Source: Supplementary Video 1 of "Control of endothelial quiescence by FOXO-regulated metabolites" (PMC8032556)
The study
The authors work on how endothelial cells, which line blood vessels, regulate their metabolism and their cell cycle. Among other experiments, they add a cell-permeable form of the metabolite S-2-hydroxyglutarate (S-2HG) to cultured human umbilical vein endothelial cells (HUVECs) and test whether it affects cell cycling.

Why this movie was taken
It is the control of a pair; the companion movie shows S-2HG-treated cells. HUVECs carry the lentiviral two-colour FUCCI reporter. Red nuclei (mCherry-hCdt1) are in G0/G1, green nuclei (mVenus-hGeminin) are in S/G2/M, and yellow nuclei express both reporters for a time. Cells got vehicle for 48 h, then the treatment was withdrawn and they were followed for 48 h more, in an IncuCyte live-cell imager. There is one panel. The printed clock runs from day 0, 0:00 to day 4, 0:00; that zero is the start of treatment is likely but not stated. The frame interval and scale are not given, and no label names the treatment.

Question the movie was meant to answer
How are control cells distributed between the reporter colours, and does this change over the four days?

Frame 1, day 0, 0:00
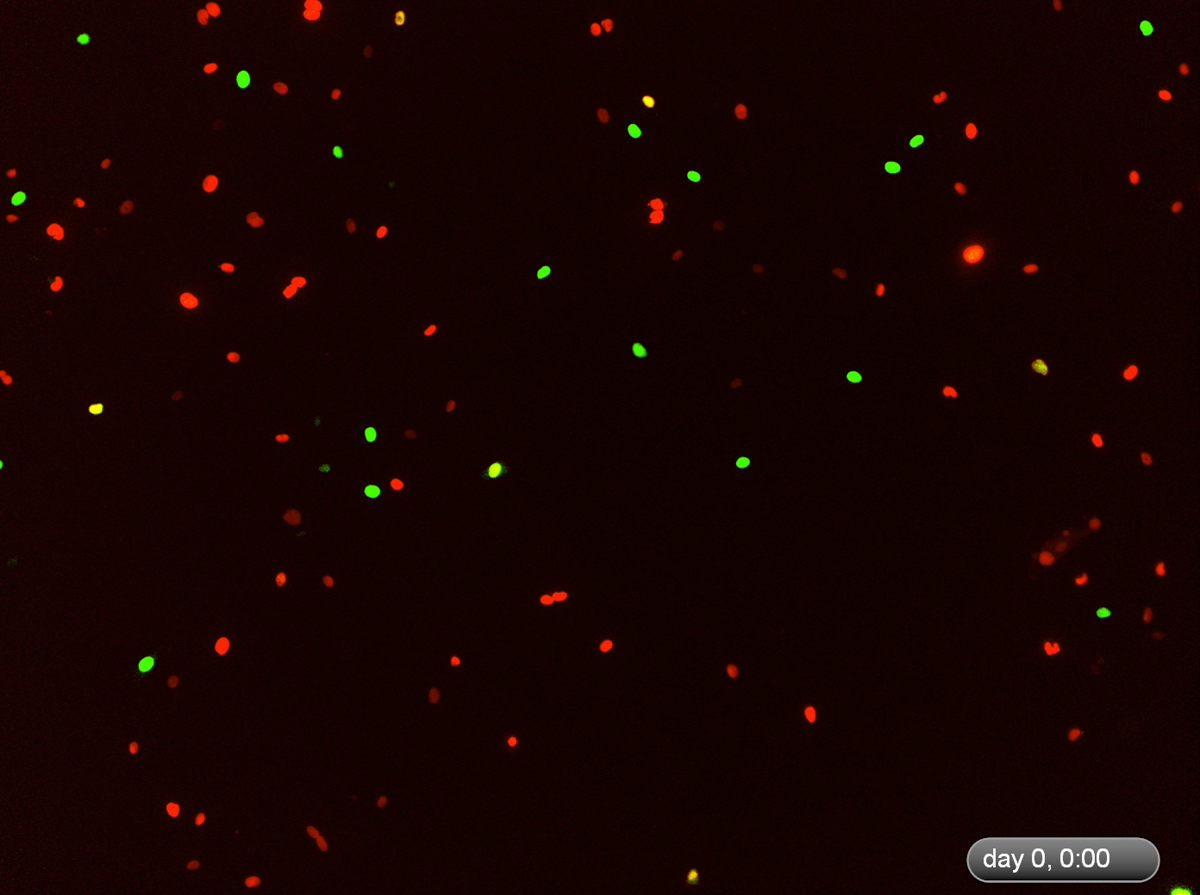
These are human umbilical vein endothelial cells, which in a vessel mostly rest in G0 but re-enter the cycle when sparse and supplied with growth factors. Only their nuclei show, because the FUCCI reporters are nuclear fragments whose abundance follows two ubiquitin ligases. SCF-Skp2 destroys the hCdt1 fragment once S phase begins, so mCherry builds up in G0/G1; APC/C-Cdh1 destroys the hGeminin fragment from late mitosis through G1, so mVenus builds up in S/G2/M. Nuclei carrying both are usually crossing from G1 into S, while newly divided cells can briefly carry neither and go unseen. As the vehicle control, this culture sets the baseline against which any S-2HG effect on cycling will be judged.

The population starts asynchronous and weighted toward G0/G1: roughly three-quarters of the visible nuclei carry hCdt1 alone, about a fifth hGeminin alone, and only a handful both, as expected of a short transition. The cycling cells are scattered among the others, with no sign of synchrony. hCdt1 brightness varies widely, probably reflecting both time since division and unequal lentiviral expression. Several hCdt1 nuclei lie in close pairs, possibly recent sisters. One frame cannot separate quiescent G0 cells from those passing through G1. The labelled nuclei are well spaced, so there is probably room to proliferate, although unlabelled cells would be invisible.

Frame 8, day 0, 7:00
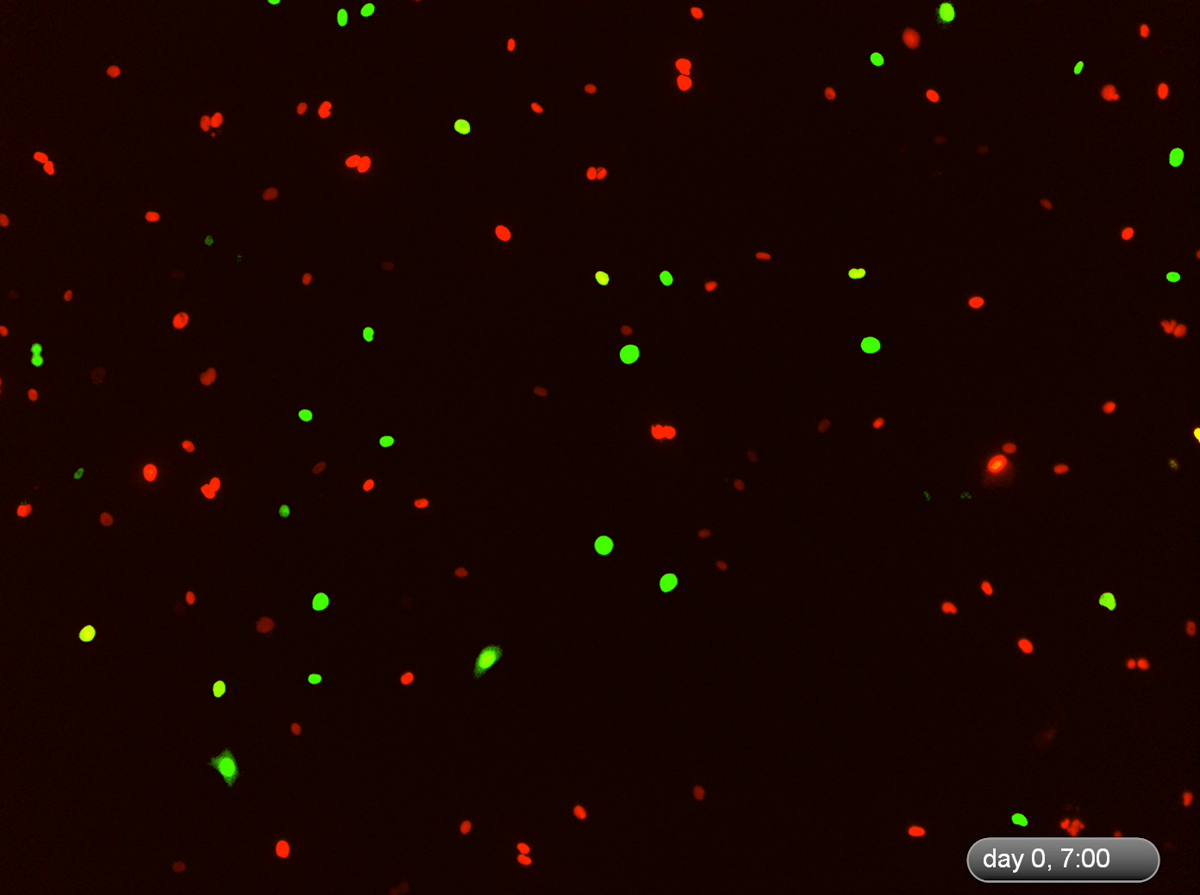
The control culture is actively feeding cells from G1 into S phase: hGeminin-only nuclei rise from 18% to 23% of those visible in six hours within one field. One nucleus in the lower left that carried mainly hCdt1 at the start gained hGeminin within about two hours and has since been losing hCdt1, as expected when APC/C-Cdh1 switches off and SCF-Skp2 begins clearing the hCdt1 fragment. A neighbouring nucleus with only faint hGeminin brightened over several hours, consistent with progress through S phase. Some nuclei still carry both reporters after seven hours, so my earlier "short transition" needs correcting: hCdt1 clearance can lag well behind hGeminin accumulation.

Cells probably also leave the cycle's other end. Two bright hGeminin nuclei vanished within the first hour, as APC/C-driven destruction at mitosis would produce, though I see no daughters. By 7:00 several hGeminin-only nuclei have become large and round, and a lower-left cell is filled with hGeminin to its edges, as if nuclear envelopes are breaking down.

hCdt1-only nuclei still predominate, about 70%. The field shifted in the last hour, bringing in different cells, so only the earlier rise is a clean comparison.

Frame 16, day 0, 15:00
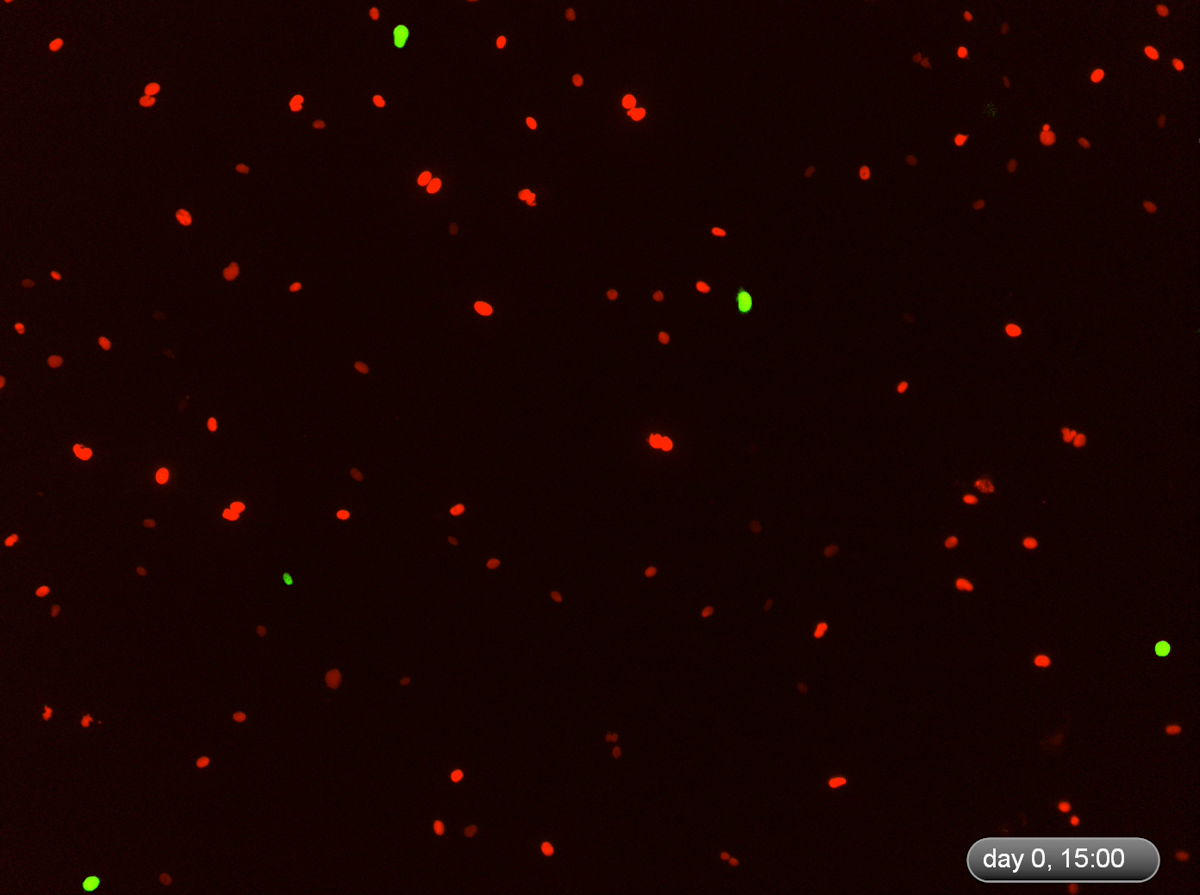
The control cells are emptying out of S/G2/M faster than new ones enter: hGeminin-only nuclei fall from about 26% to 4% of those visible, too large a drop for drift of the field. Many leave by dividing. The swollen nuclei are dark by 8:00, when the filled lower-left cell becomes two hGeminin bodies; they are dark an hour later, as APC/C would cause.

Cells that still hold hCdt1 leave visible daughters. A spindle-shaped cell at 11:00 is two small hCdt1 nuclei at 12:00. A lower-central cell, with hGeminin spread into its cytoplasm for hours, rounds up at 11:00, is two-lobed at 12:00 and is a close hCdt1 pair by 13:00, so cytoplasmic hGeminin alone does not mark mitosis. A lower-left nucleus that was double-positive from the start stays so until 13:00, then becomes two dim hCdt1 bodies that separate. The neighbour I followed into S phase has not yet divided.

Few nuclei replace these, so S-phase entry has slowed, or a partly synchronous wave has passed. One very bright double-positive cell became speckled hCdt1 remnants, possibly death or failed mitosis.

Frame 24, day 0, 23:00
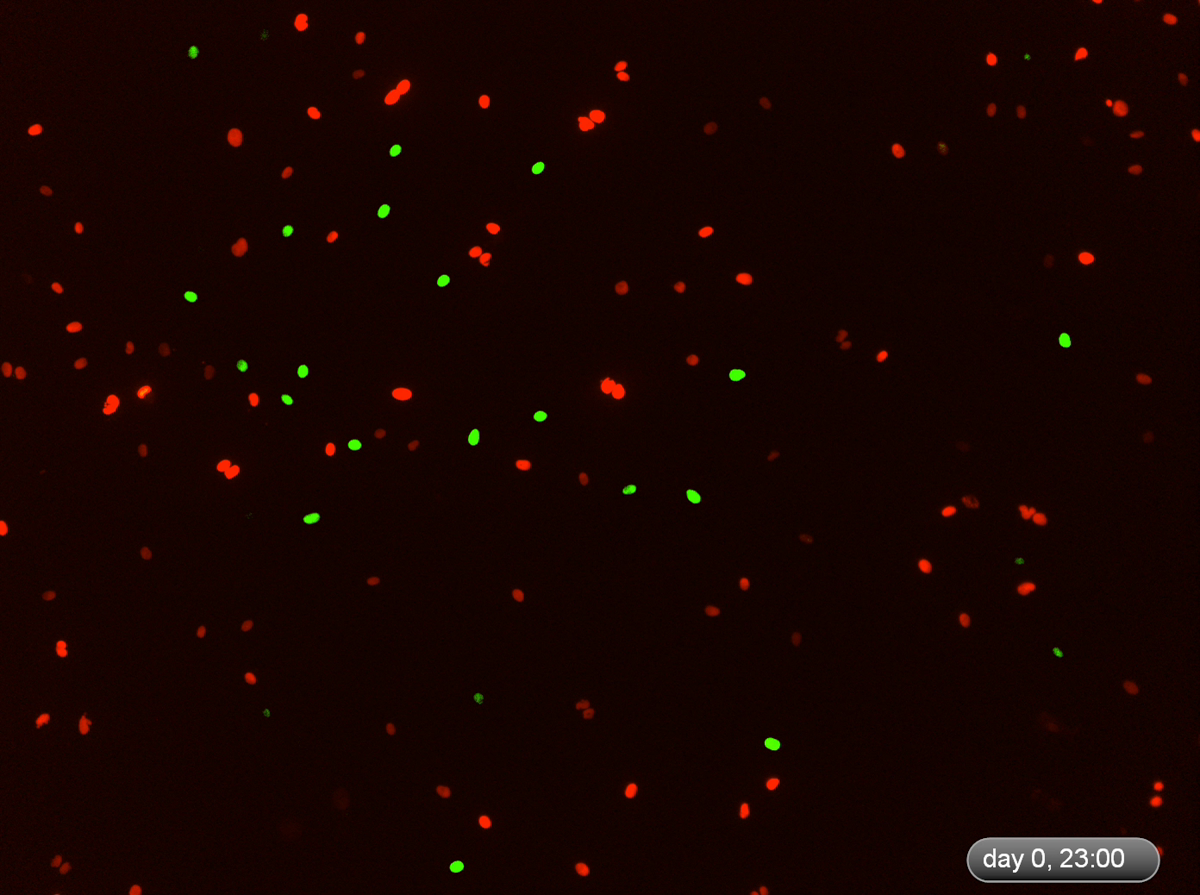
The control cells have resumed S-phase entry, as a loosely synchronous cohort. hGeminin nuclei first appear faintly in several places around 18:00, brighten over one to three hours as expected once APC/C-Cdh1 is off, and keep joining until 23:00. They rise from about 5% to one-fifth of visible nuclei, mostly clustered in the left-centre of the field.

Few pass through a visible double-positive stage. One dim hCdt1 nucleus gains hGeminin and brightens by 20:00, but many others emerge where nothing was detectable. So an unseen pool feeds S phase, probably cells with hCdt1 below detection because of early G1 or weak reporter expression; my scarcity of double-positives was a poor sign of slowed entry. The rebound also argues against lasting growth-factor depletion or contact inhibition.

The older cohort divides. One large central nucleus with residual hCdt1 is replaced between 19:00 and 20:00 by a close hCdt1 pair, probably its daughters. At the left edge an hCdt1-only cell swells at 18:00 and is two small hCdt1 nuclei an hour later, so hCdt1 alone does not exclude mitosis. Another hGeminin cell, at upper right, broke into scattered fragments by 18:00, probably dying.

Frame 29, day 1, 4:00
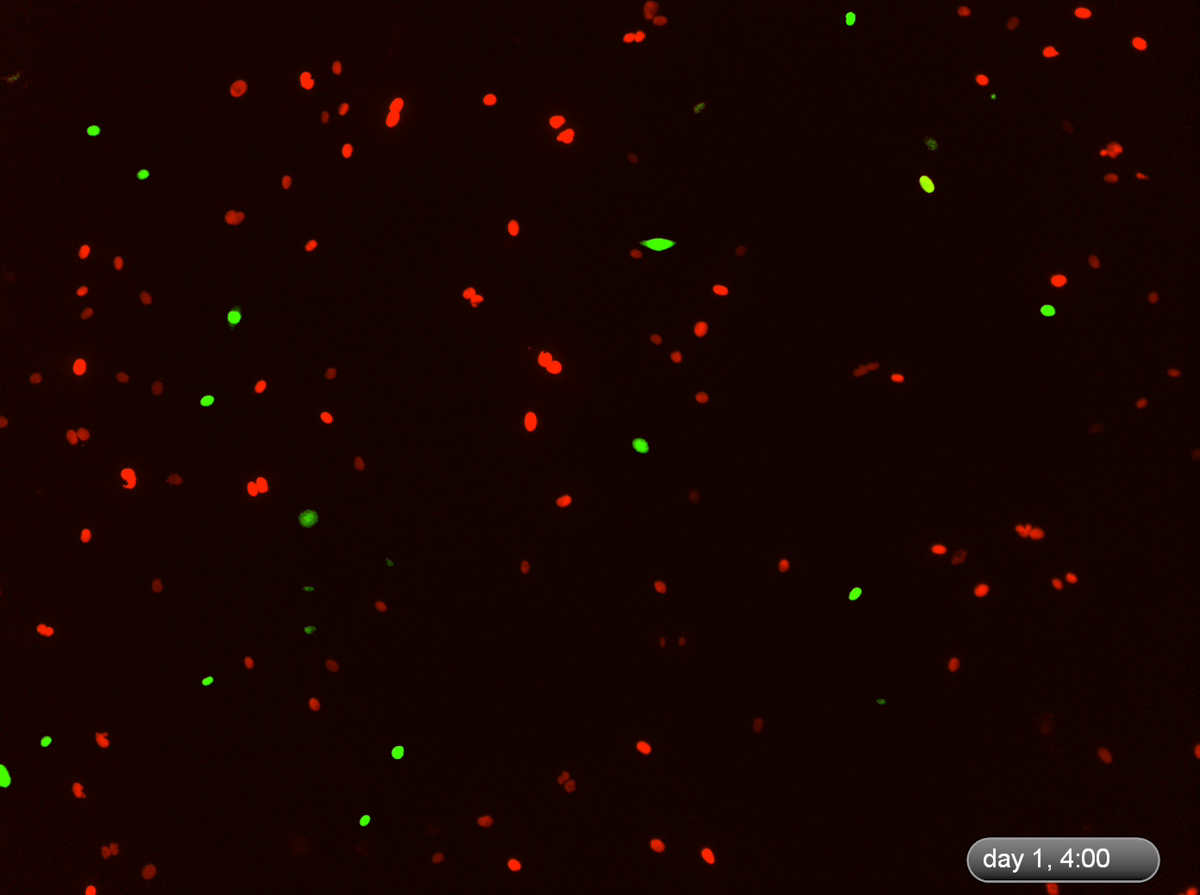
The cohort that entered S phase last evening is now passing out of S/G2/M, probably by dividing. Several hGeminin nuclei become larger or irregular and vanish within about an hour. Others show the signal spread through the cell: two spindle-shaped cells that are dark an hour later (0:00 to 3:00), another in the upper centre at 4:00, and a round, dimming one at left-centre that was a bright nucleus an hour earlier. This fits nuclear envelope breakdown releasing hGeminin into the cytoplasm before APC/C destroys it. No hCdt1 pair follows at the first two sites, unlike the hCdt1-carrying mothers of day 0. These mothers showed no hCdt1 themselves, so they probably express that reporter weakly or not at all.

The left-centre cluster has largely emptied, but entry continues elsewhere: two faint hGeminin nuclei near the bottom brightened, so hGeminin-only nuclei fall only slightly, from about 20% to 18%. In the upper right, an hCdt1 nucleus gained hGeminin from 0:00 and still carries both at 4:00. An hCdt1-only cell near the upper centre elongates at 1:00 and is two nuclei by 2:00, another division without visible hGeminin. Most hCdt1 nuclei stay unchanged.

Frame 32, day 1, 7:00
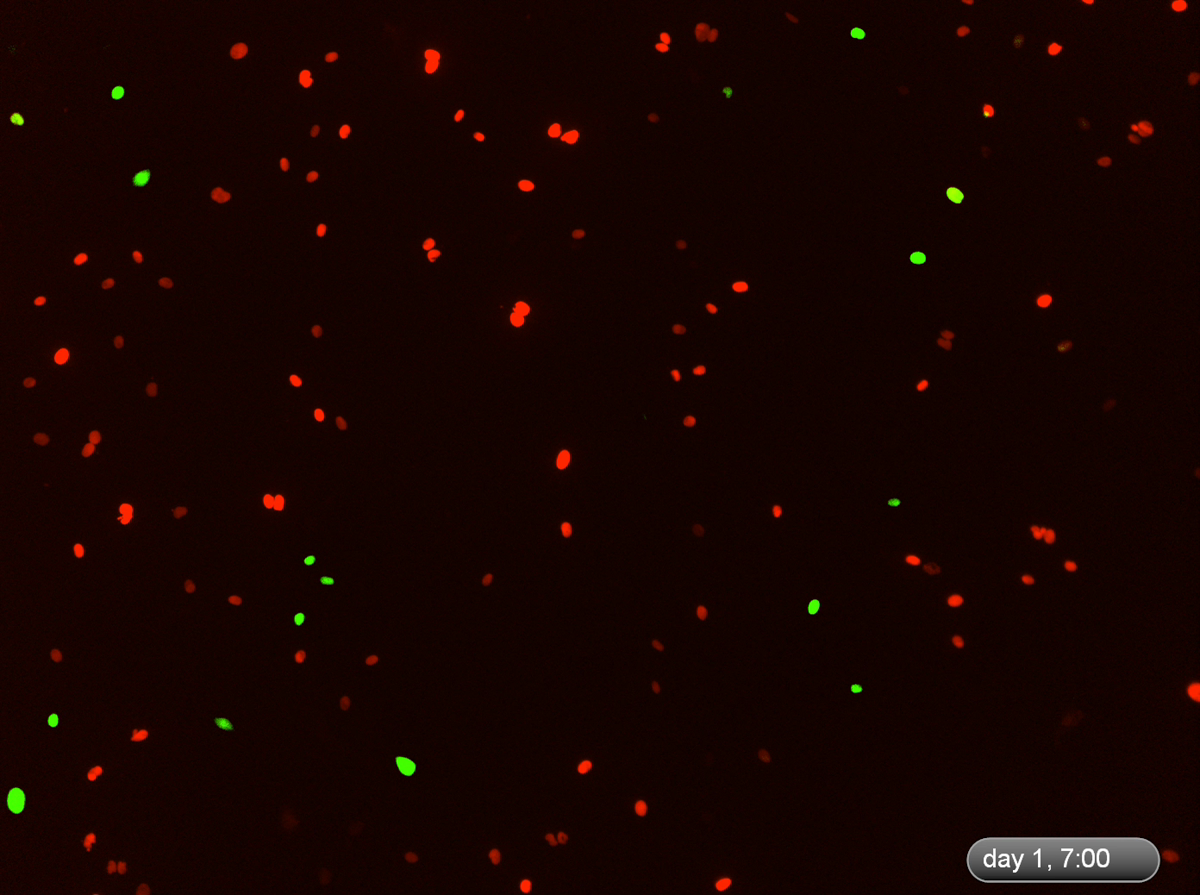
The culture is holding a rough balance between S-phase entry and division: hGeminin-only nuclei stay near 15% although individual cells keep turning over. The spindle-shaped hGeminin cell and the dim, round one both lost their signal by 5:00, as expected of APC/C at mitotic exit, and again no hCdt1 daughters appear in their places. Meanwhile three small nuclei below left-centre brightened together, and others lit up toward the right, so entry continues in local groups. By 7:00 two more hGeminin nuclei look enlarged or blurred, perhaps entering mitosis.

Two more cells showing only hCdt1 divide. One, upper centre, became two compact bodies in a diffuse haze at 5:00, then two small nuclei moving apart; another, nearby, swelled and dimmed before a separating pair replaced it. hCdt1-only therefore cannot be read strictly as G0/G1: some such cells are cycling, probably with weak or absent hGeminin reporter and incomplete hCdt1 clearance. Some hGeminin-only cells may be the converse, lacking usable hCdt1 reporter. The upper-right cell still carries both reporters after seven hours.

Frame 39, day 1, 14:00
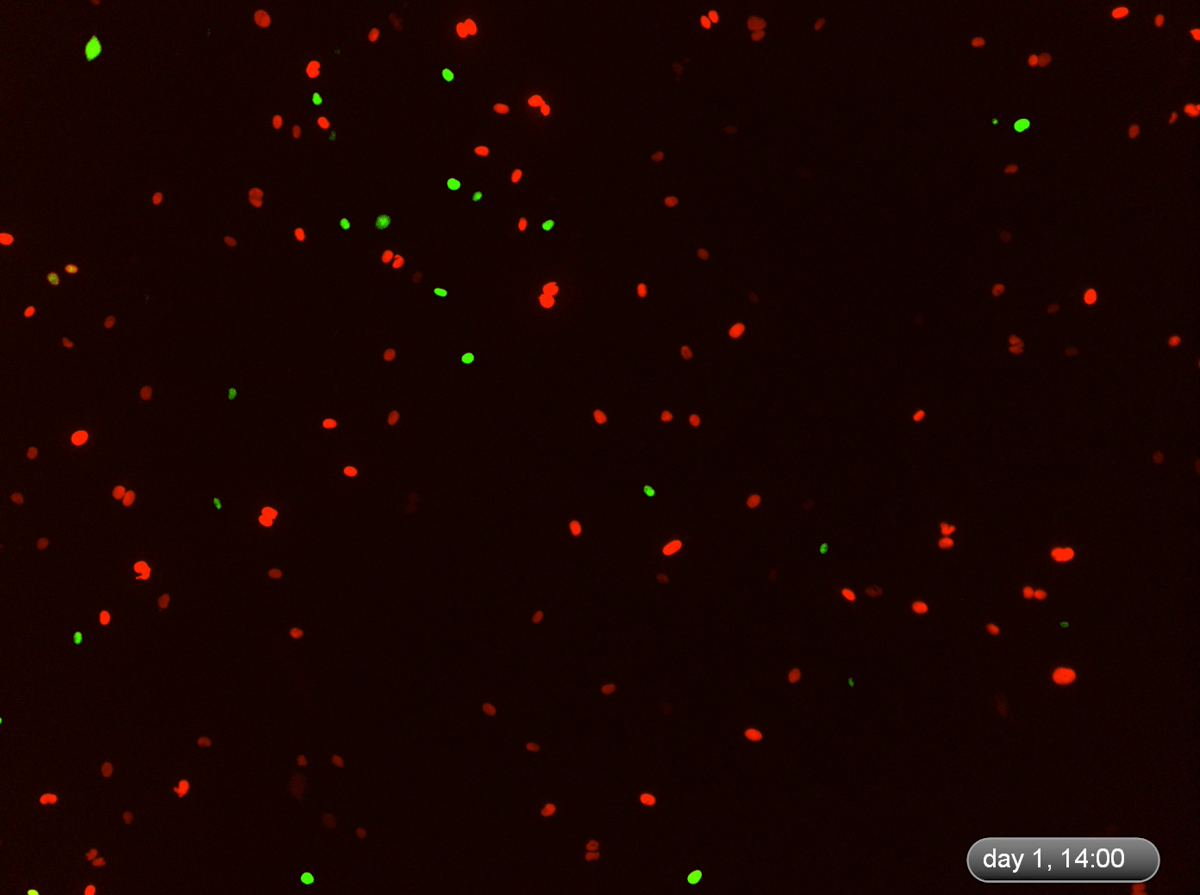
A second local wave of S/G2 entry is replacing cells that leave by mitosis, lifting hGeminin-only nuclei from about 14% to 17%. In the upper left, two faint hGeminin nuclei appear at 9:00, and by 14:00 about ten occupy what had been an hCdt1 neighbourhood. Its hCdt1 nuclei mostly remain, so the recruits again come from cells with undetectable hCdt1.

The upper-right double-positive cell fills its spindle-shaped body with signal at 10:00, is two small hCdt1 nuclei at 11:00 and the pair has moved apart by 12:00. This is a division carried through with residual hCdt1, so incomplete hCdt1 clearance does not block mitosis. A cell at the upper-left edge, also retaining some hCdt1, spreads likewise at 14:00.

The lower-left trio loses its signal by 12:00, some five to eight hours after brightening. That is close to the 7.6 hours of S plus G2 measured in HUVECs, in which geminin signal lags slightly behind S-phase onset (PMC11564245). One hCdt1-only nucleus divides at 8:00, its daughters separating by 9:00, while two hCdt1 nuclei at the left edge gain hGeminin together, perhaps as sisters.

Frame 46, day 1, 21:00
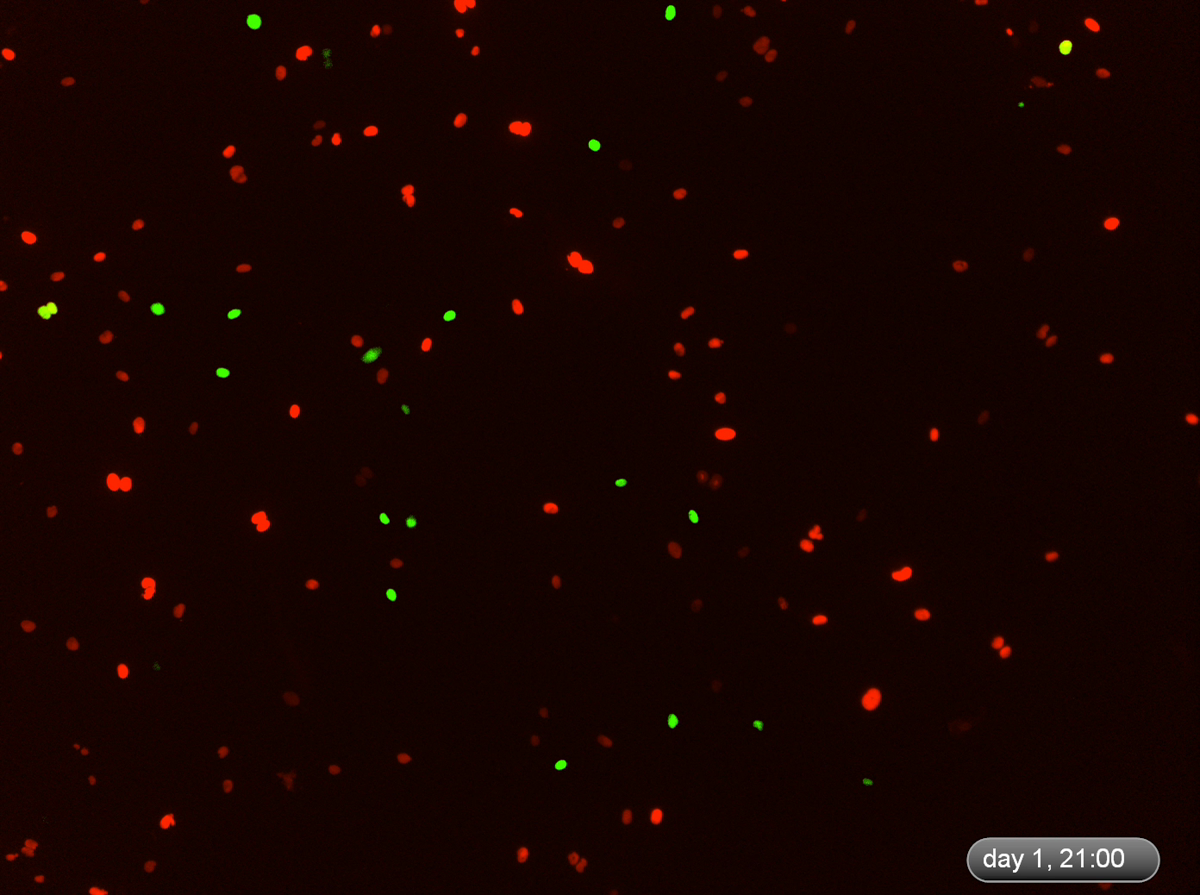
The control culture keeps turning over in local waves, with hGeminin-only nuclei remaining near 15-20%. The upper-left wave has largely emptied: one bright nucleus became a dim doublet by 15:00 and was gone an hour later, another swelled at 18:00 and then vanished, and a third is now a faint pair. This fits APC/C clearing hGeminin as cells divide. Recruits replace them farther down, at left-centre and bottom-centre.

The spread upper-left-edge cell is replaced at 15:00 by two small hCdt1 nuclei, a second division completed with residual hCdt1. An hCdt1-only cell above the centre swells into a tailed body at 17:00 and is two nuclei by 18:00. One keeps a small satellite hCdt1 body for hours, probably a micronucleus from a missegregated chromosome.

A lower-right trio brightens from faint signals at 14:00 and all three are lost by 20:00, again a window close to the published HUVEC S plus G2; the neighbours may be related cells progressing together. The left-edge pair gains hGeminin in step, its two nuclei now touching, yet still carries hCdt1 after seven hours. Many bright hCdt1 nuclei remain unchanged, probably resting or in long G1.

